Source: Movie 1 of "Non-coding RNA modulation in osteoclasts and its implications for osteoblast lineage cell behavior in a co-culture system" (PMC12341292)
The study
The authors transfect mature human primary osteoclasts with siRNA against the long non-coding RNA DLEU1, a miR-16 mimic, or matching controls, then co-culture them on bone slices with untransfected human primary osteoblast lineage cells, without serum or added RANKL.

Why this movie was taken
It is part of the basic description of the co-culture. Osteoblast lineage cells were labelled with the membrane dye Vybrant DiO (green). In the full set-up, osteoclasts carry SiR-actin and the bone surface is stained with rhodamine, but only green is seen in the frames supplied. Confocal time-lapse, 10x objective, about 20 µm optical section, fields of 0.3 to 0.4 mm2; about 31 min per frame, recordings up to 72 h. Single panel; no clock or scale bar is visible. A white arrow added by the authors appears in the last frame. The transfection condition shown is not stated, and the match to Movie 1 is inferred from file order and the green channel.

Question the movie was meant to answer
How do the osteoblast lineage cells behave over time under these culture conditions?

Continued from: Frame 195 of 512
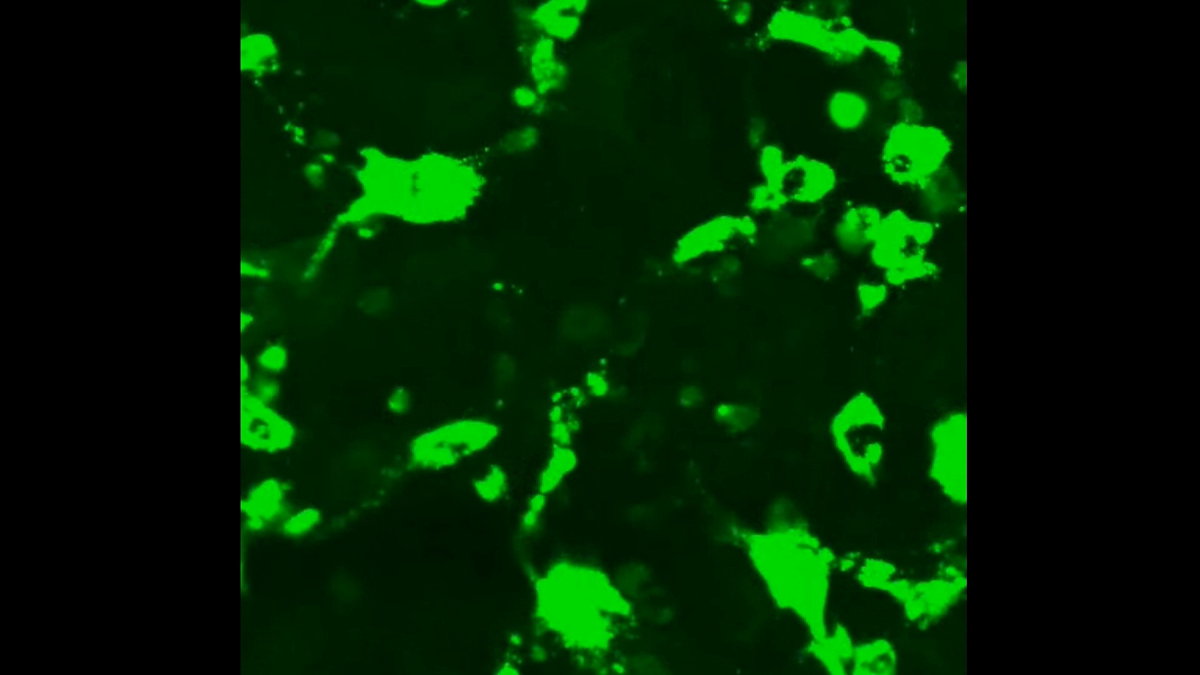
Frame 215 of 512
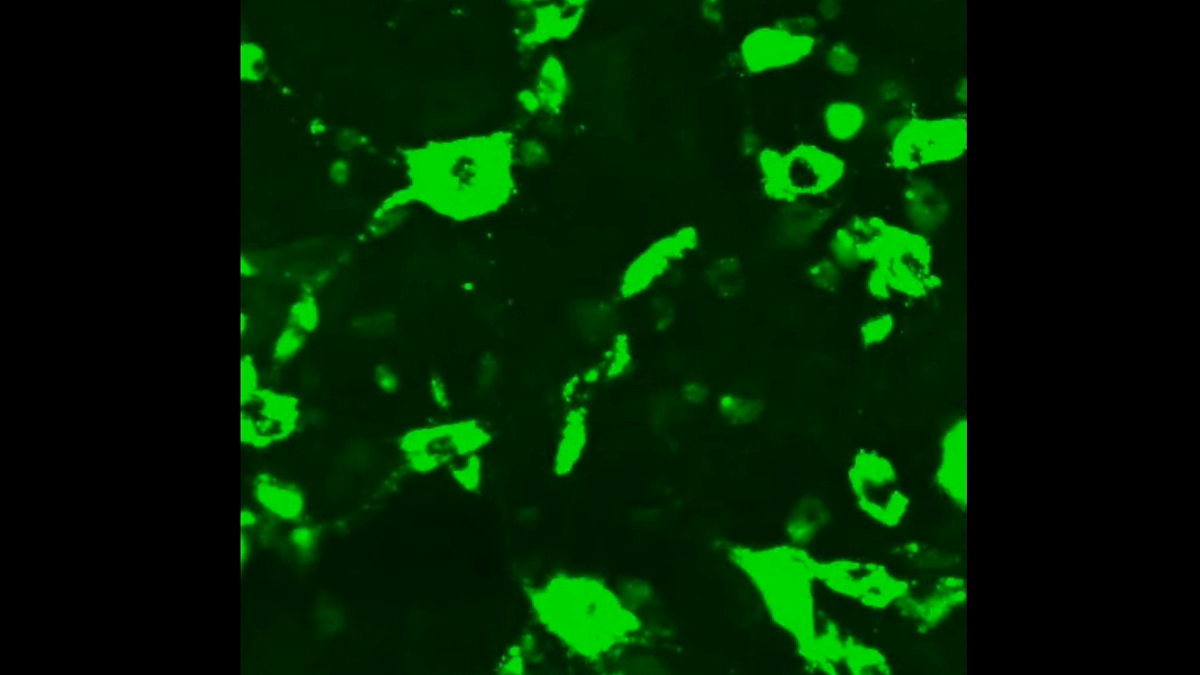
The osteoblast lineage cells are coordinating front and rear better, so bodies now travel while their contacts keep changing. The upper star keeps crawling behind its broad front as a dark, probably nuclear area appears in its thinning or refocused body. With other cells it now covers about a quarter of the area once enclosed by the collapsed osteoclast ring. Osteoblast lineage cells in a similar co-culture visit osteoclast pits and stay there longer than the osteoclasts do (PMC12266958). This could be such a visit, although DiO shows neither a pit nor attraction. Its tail meets, or overlaps, an elongated marginal cell midway, then the link fades to speckles; the gap in the last note was therefore not final. An elongated cell leaves the cluster on the far side by extending a narrow tip, then bringing its body forward and shortening, probably through actin-driven protrusion followed by rear contraction.

Partner exchange continues: the marginal arm flattens and reaches the corner cell, a compact body meets the rod, and the polygonal cell's small partner drifts farther off. The beaded strand draws away from the lower star and gathers into two solid bodies. That weakens the case for terminal fragmentation and favours thin, contractile cells, though DiO cannot establish viability. The still-round cell shows that spreading remains uneven.

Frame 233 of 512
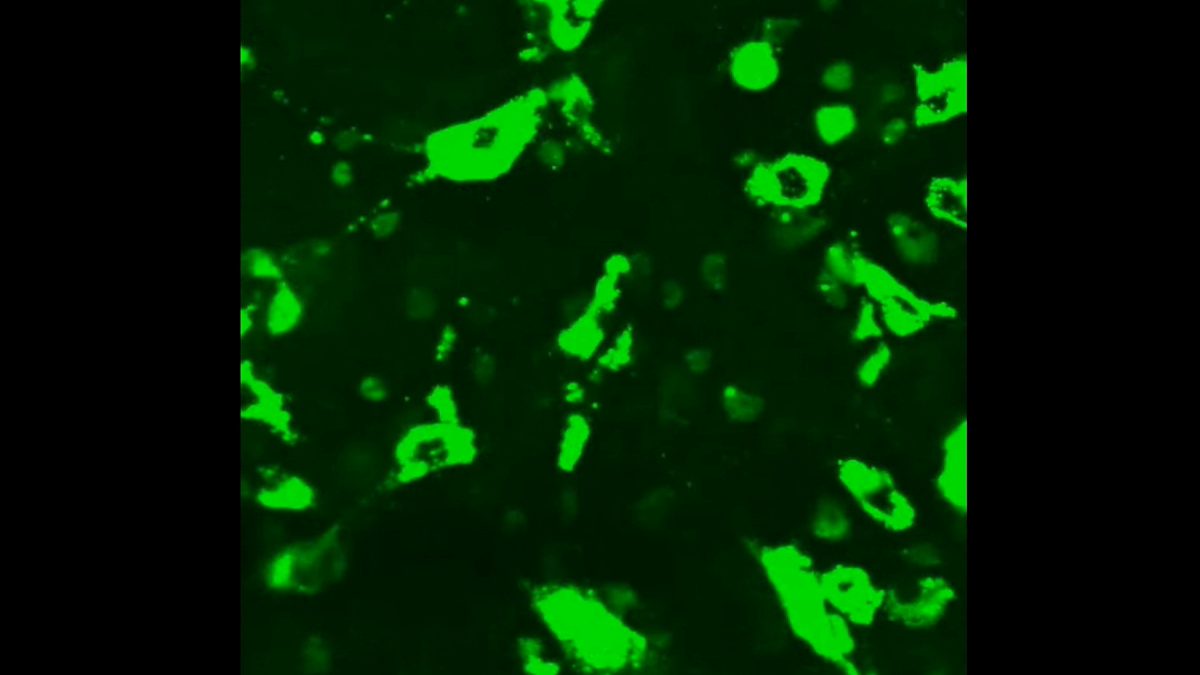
The osteoblast lineage cells continue to alternate between travelling and regrouping. The upper star now has a clear axis: its leading side narrows toward a small neighbour, while its tail thins and breaks into beads in the last image. This fits contractility overcoming rear adhesions and leaving membrane behind. The neighbour becomes a granular strand as the front arrives; displacement, retraction or overlap could explain that.

The elongated cell that had left its cluster shifts back along its axis. Its bulk gathers at the end nearest the beaded strand and its other end narrows, suggesting a reversal of polarity. The compact body beside the rod disappears into its outline before an arm emerges on the opposite side; a small cell passing beneath or over it is possible.

The cluster near the polygonal cell tapers and releases a small, angular cell. In contrast, a previously spread cell near the upper margin rounds up smoothly, consistent with adhesion loss or early mitosis. Without a nuclear marker or daughter cells, neither is established.

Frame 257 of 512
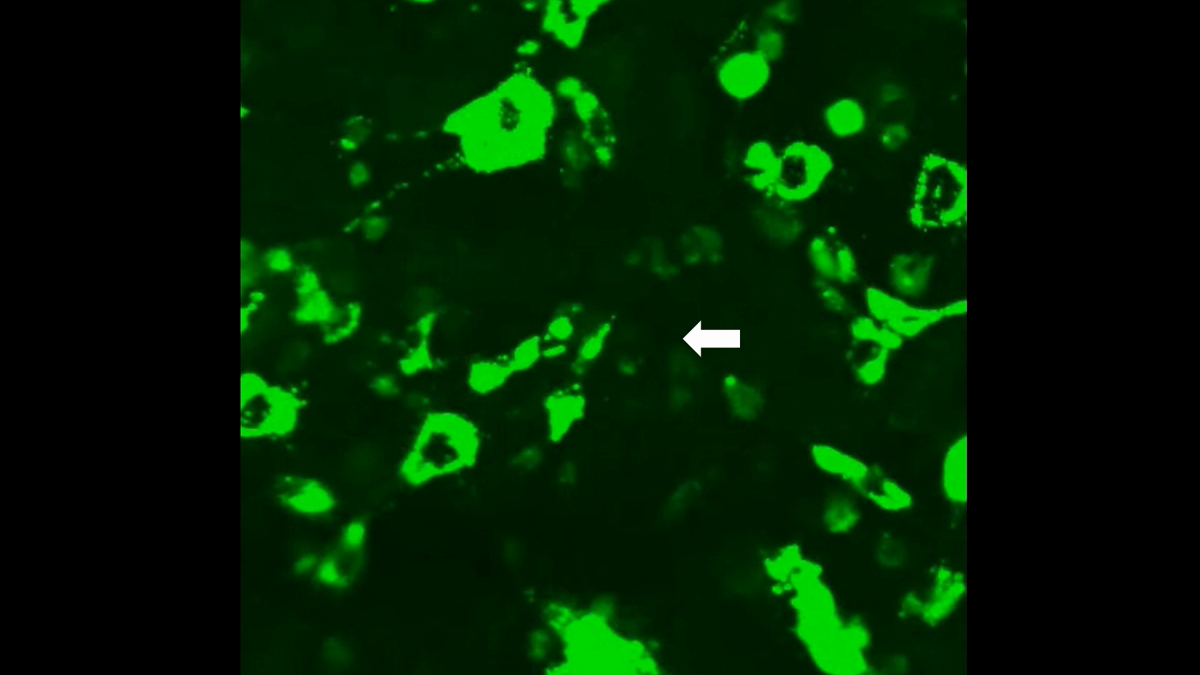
The osteoblast lineage cells can elongate faster than they can hold a stable axis, most clearly in the cell that had been reversing polarity. It sends a thin tip toward its small neighbour and stretches into a bent strap as a compact piece comes away behind. It then shortens with swollen ends and pinches into a chain of lobes. Cortical tension on a weakly anchored strap could cause this; apoptotic fragmentation, or separate cells moving apart, also remain possible. In the three-channel recording of this field the strap's tip meets a rounded, actin-rich cell just before it shortens, so contact with that neighbour may have triggered the recoil. The authors' arrow appears midway through the interval; a slender, beaded cell lies nearest its tip, with this strap behind, so its target is uncertain.

Nearby, the cell with a dark, probably nuclear centre loses its arm and tail and becomes compact. The arm moves off as a small, branched body, so it was probably a separate cell or a detached piece.

The upper star broadens and advances while its tail stays beaded. The rounded cell near the upper margin remains round without producing daughters, favouring adhesion loss over mitosis.

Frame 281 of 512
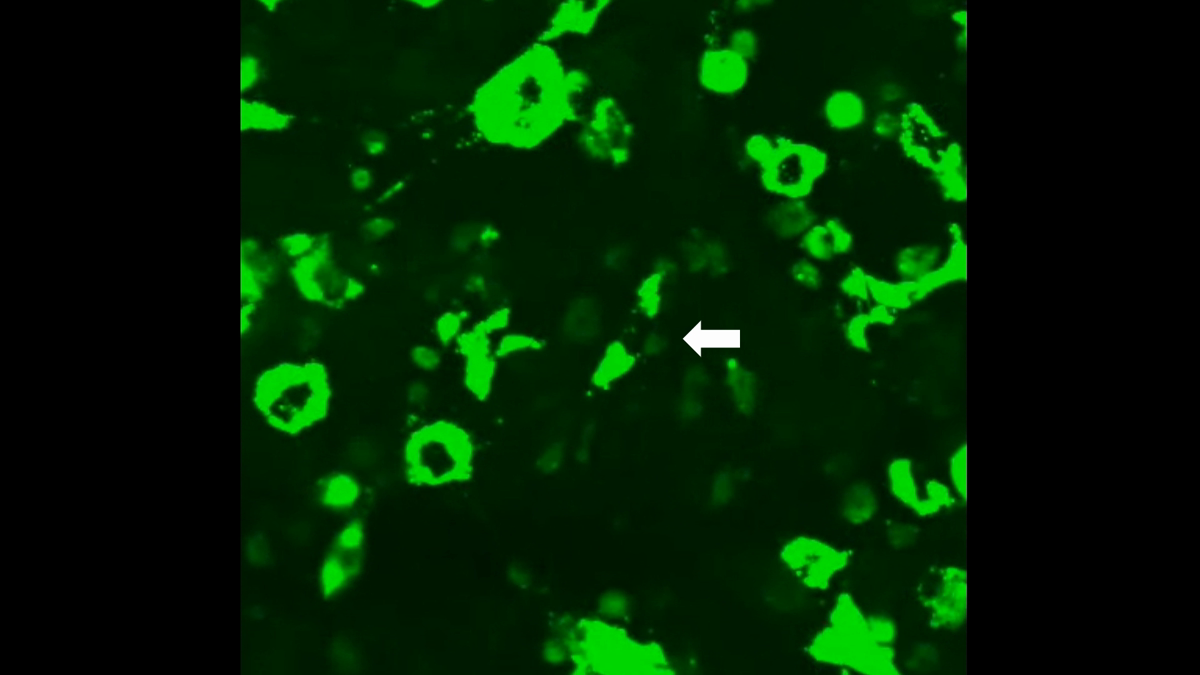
The osteoblast lineage cells are recovering from extreme stretching, and the cell that pinched into lobes shows this best. Its chain first gathers into a compact two-lobed body, then elongates and puts out arms, so I would now drop apoptotic fragmentation as the likely reading of the last note. Cortical tension probably shortened it before new protrusion resumed, perhaps helped by firmer adhesion. The compact piece beside it becomes angular and extends its own arm, so it is probably a separate small cell.

The small neighbour throws out a long beaded process that collapses late, leaving isolated speckles. Two slender cells near the arrow share a beaded strand briefly, then lose it as both drift away from the lobed cell.

The upper star rounds into an oval and advances toward a cell stretching from the margin, while its tail breaks and leaves a segment behind, as expected of rear adhesions outlasting the membrane link. A broad strap near the opposite margin divides late into two bodies, more likely cells parting than mitosis.

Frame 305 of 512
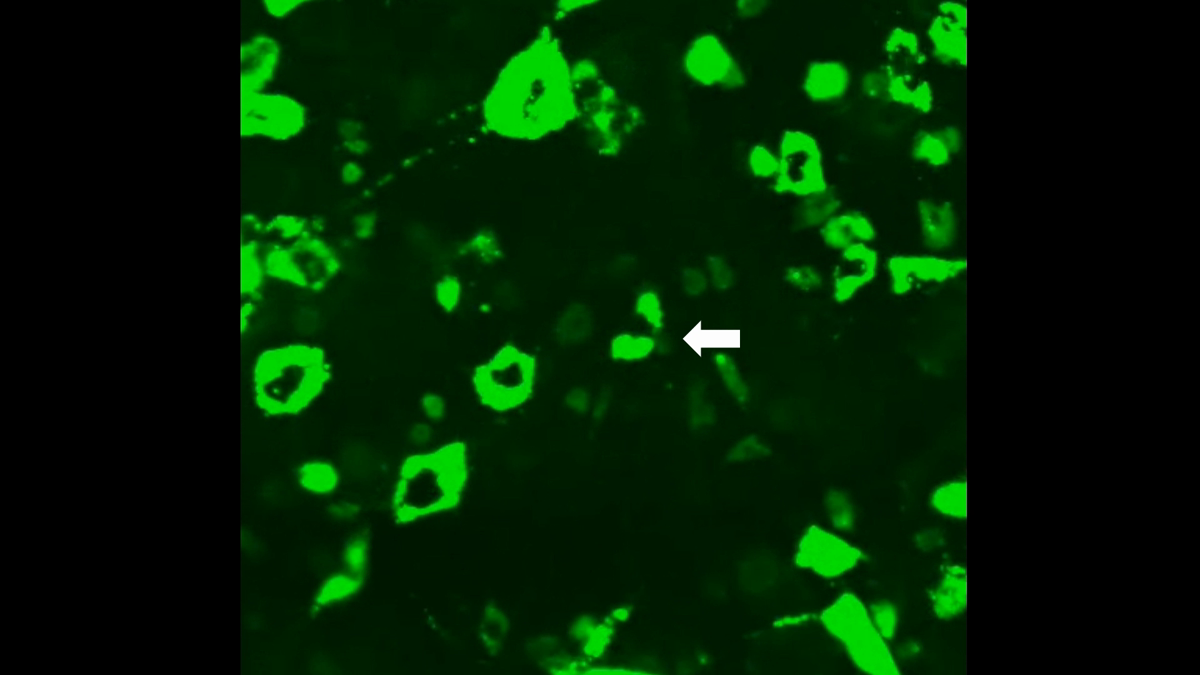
The osteoblast lineage cells are now re-spreading and polarising after their stretching. The cell that pinched into lobes takes back its arms and becomes a flat ring around a dark, probably nuclear centre, with the larger change late in the interval. This confirms recovery over apoptosis. The angular piece I called a separate small cell is absorbed into it, so it was more likely an arm, although overlap is possible; another compact body stays apart. Below, the round, ring-shaped cell pulls its edge into corners, suggesting tension focused on a few adhesions.

The two slender cells near the arrow shorten and come back almost into contact, so their parting was temporary. The former strap's pieces separate, join, then part again, leaving a crescent-shaped cell against a different neighbour.

The upper star tapers toward the marginal cell, but a gap opens as that cell withdraws. Its tail segment dissolves into long beaded lines, probably retraction fibres left by yielding rear adhesions.

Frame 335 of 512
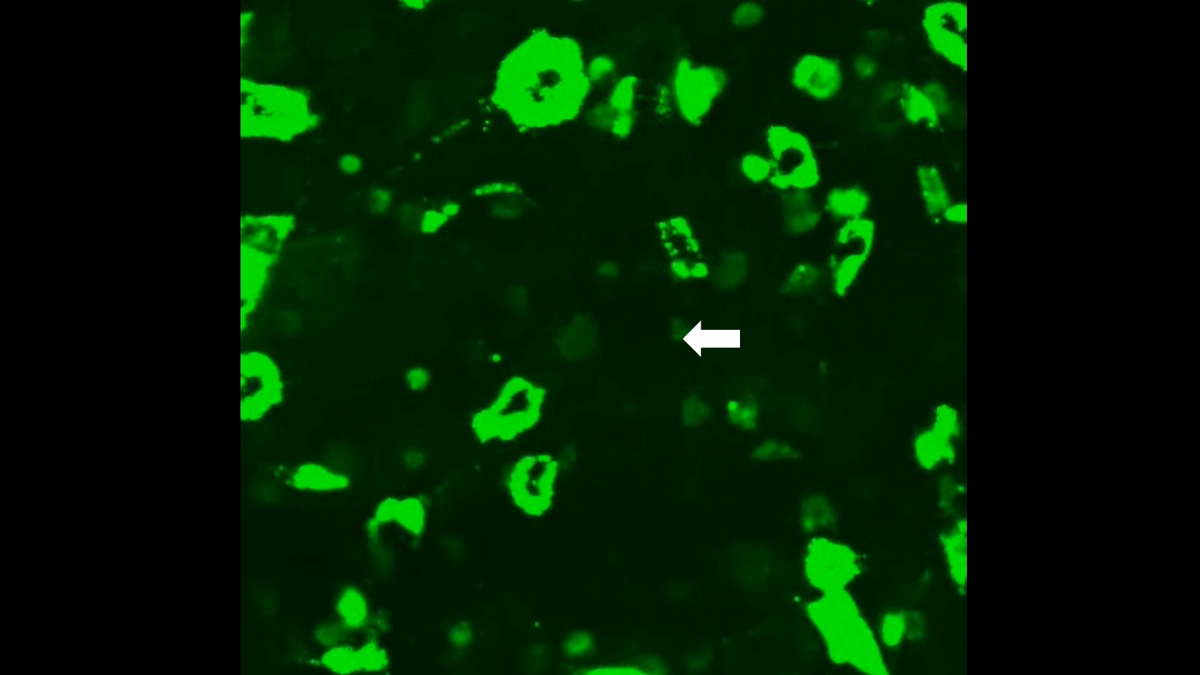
The osteoblast lineage cells near the arrow go through a full contact cycle: two compact bodies lying almost together stretch into a shared chain of beads, then pull apart and re-spread. The link breaks within one image interval. One partner then moves toward the recovered cell and flattens into an oval ring, while the other retreats the opposite way and becomes a granular frame. Contractility probably thinned and broke the bridge. A late-separating daughter pair is possible, but their earlier meetings and partings, and the separate actin outlines they already have in the three-channel recording of this field, favour migratory contact. There, a thin line of actin still joins their positions after the dye bridge has gone, perhaps a tether or another cell's process that both follow.

The ring below stretches toward one corner, then opens on one side into a crescent. I would therefore be less sure that its dark centre was a nucleus; it could be a gap or very thin, poorly labelled cytoplasm.

The upper star gives up its taper and spreads radially with a ruffled edge, losing polarity as its old trail fades. A compact oval cell stretches into a spindle. The polygonal cell joins the large strap, which first withdraws its beaded side process.

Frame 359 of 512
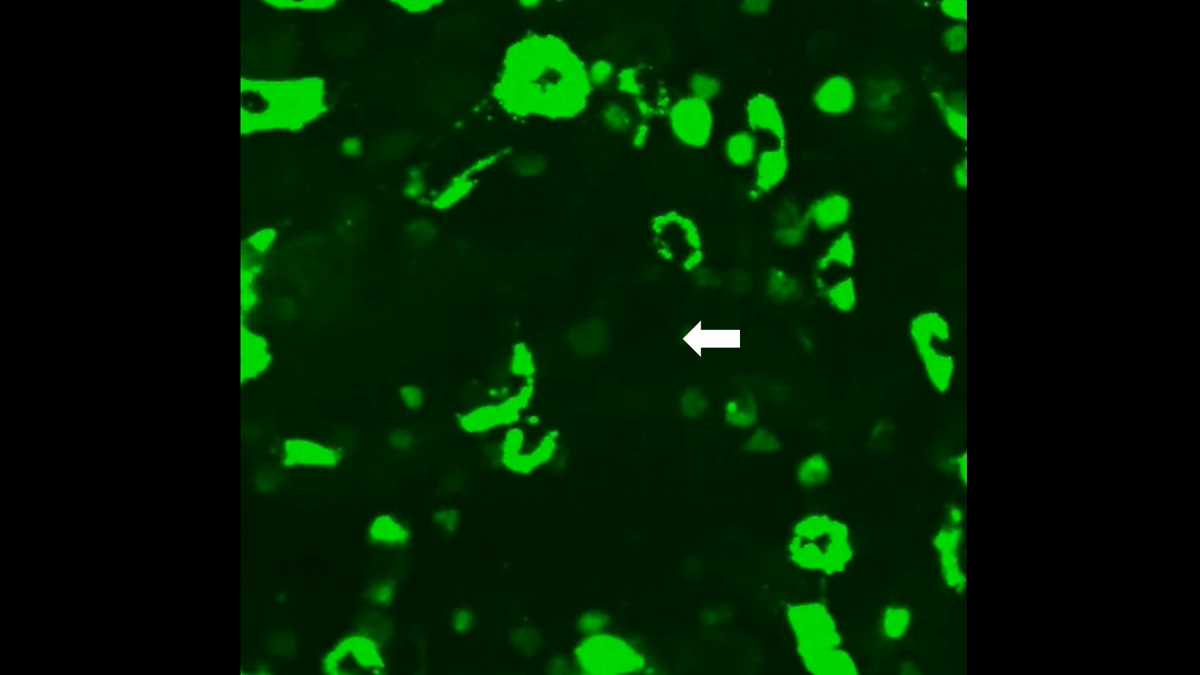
The osteoblast lineage cells are breaking their ring shapes, probably because uneven tension and adhesion thin one side of the cell below what DiO can show. Of two adjacent rings, one opens stepwise into a hooked strap with loose granules and the other into a U. A third opens beside its round neighbour, then stretches into two lobes joined by a narrow bridge. Dark centres of this kind can be nuclei, but those that open to the outside could also be gaps or very thin cytoplasm.

The crescent near that third ring resolves late into two dye-rich wedges. Division is possible, but no rounding precedes it; one spindle cell with vesicles at both poles of an unlabelled nucleus would look the same.

Contacts still fail: the polygonal cell parts early from the large strap and flattens around a dark centre. Near the upper star's fading trail, two slender pieces join and lengthen, while the star stays radially spread. The granular frame-like cell persists as a ring.

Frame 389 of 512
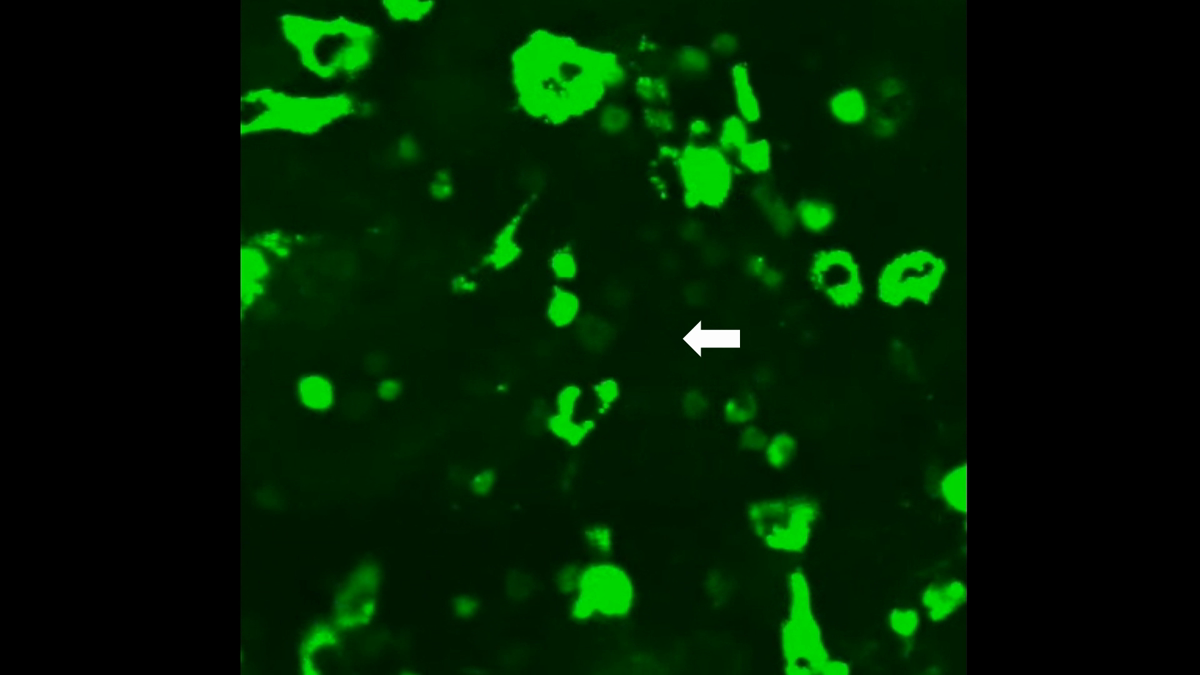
The osteoblast lineage cells are closing their open rings as readily as they broke them, so these shapes are reversible. The two dye-rich wedges stay linked by granular strands, then join into a complete ring around a dark centre, favouring one cell with a poorly labelled nucleus or very thin middle over the division raised in the last note. The hooked cell beyond it closes too, flattening as it moves alongside.

The two-lobed cell's bridge thins to beads and snaps early. One half becomes a slender strap, while the other joins the round and oval cells in a brief cluster; either two cells parted or one divided. The oval cell loses its smooth outline and reaches the granular ring, which had already broken into beads and is left as a faint arc, probably damaged or retracting.

Near the arrow, the hooked strap stretches away from its U-shaped partner, then abruptly contracts into two compact bodies. Tension probably overcame its rear adhesions, freeing it from the partner.

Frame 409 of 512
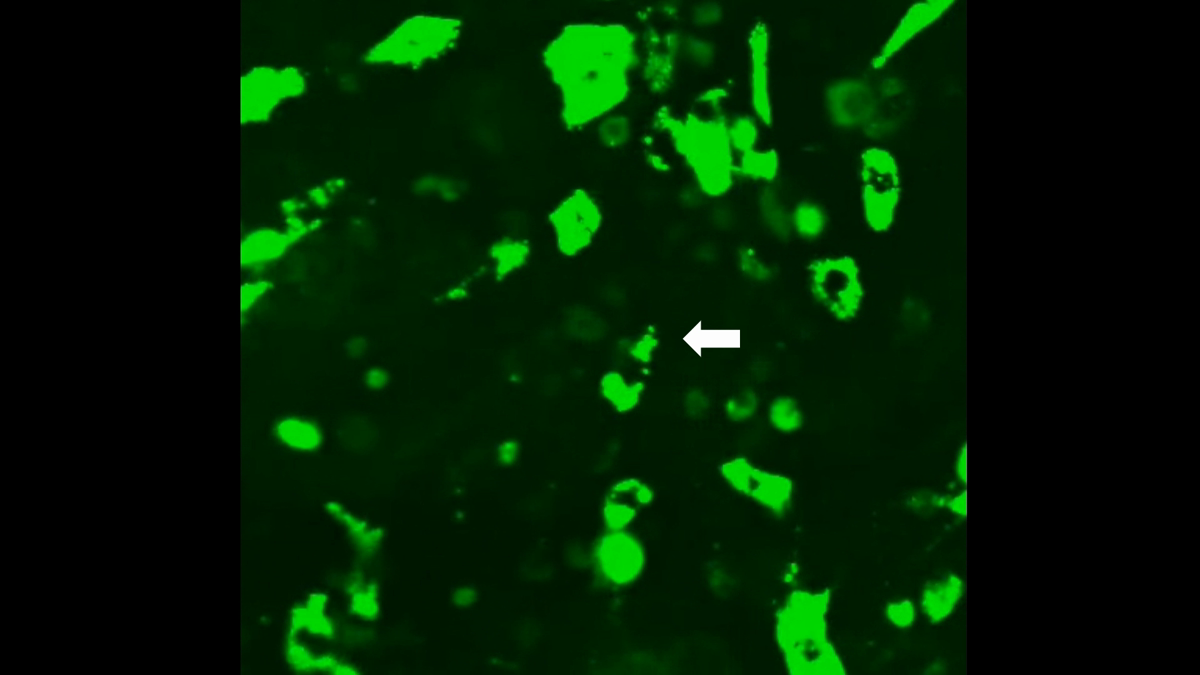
The osteoblast lineage cells meet, touch and recoil within a few images, the clearest sign yet that contact often ends in mutual withdrawal. The large strap extends a tip until it meets the polygonal cell. The link then snaps: the strap blunts and leaves beads, while its partner stretches into a bar, compacts around a dark centre and shifts away. Contact inhibition of locomotion fits, but so does a weak adhesion failing under tension. At the upper margin, a ring-shaped cell narrows, touches its neighbour, then parts as a diamond.

The two compact bodies near the arrow merge and flatten into one polygonal cell, so they were probably lobes of a single contracted cell. The U-shaped partner gathers dye at the end of one arm, which thins to beads and leaves a small satellite. The two travel together toward the arrow, so the satellite is probably part of the same cell across a thin, poorly labelled link.

Below, a large body separates late into a smooth sphere and a ring-topped cell incorporating the small pieces above. Overlapping cells parting is likelier than division, since rounding follows separation.

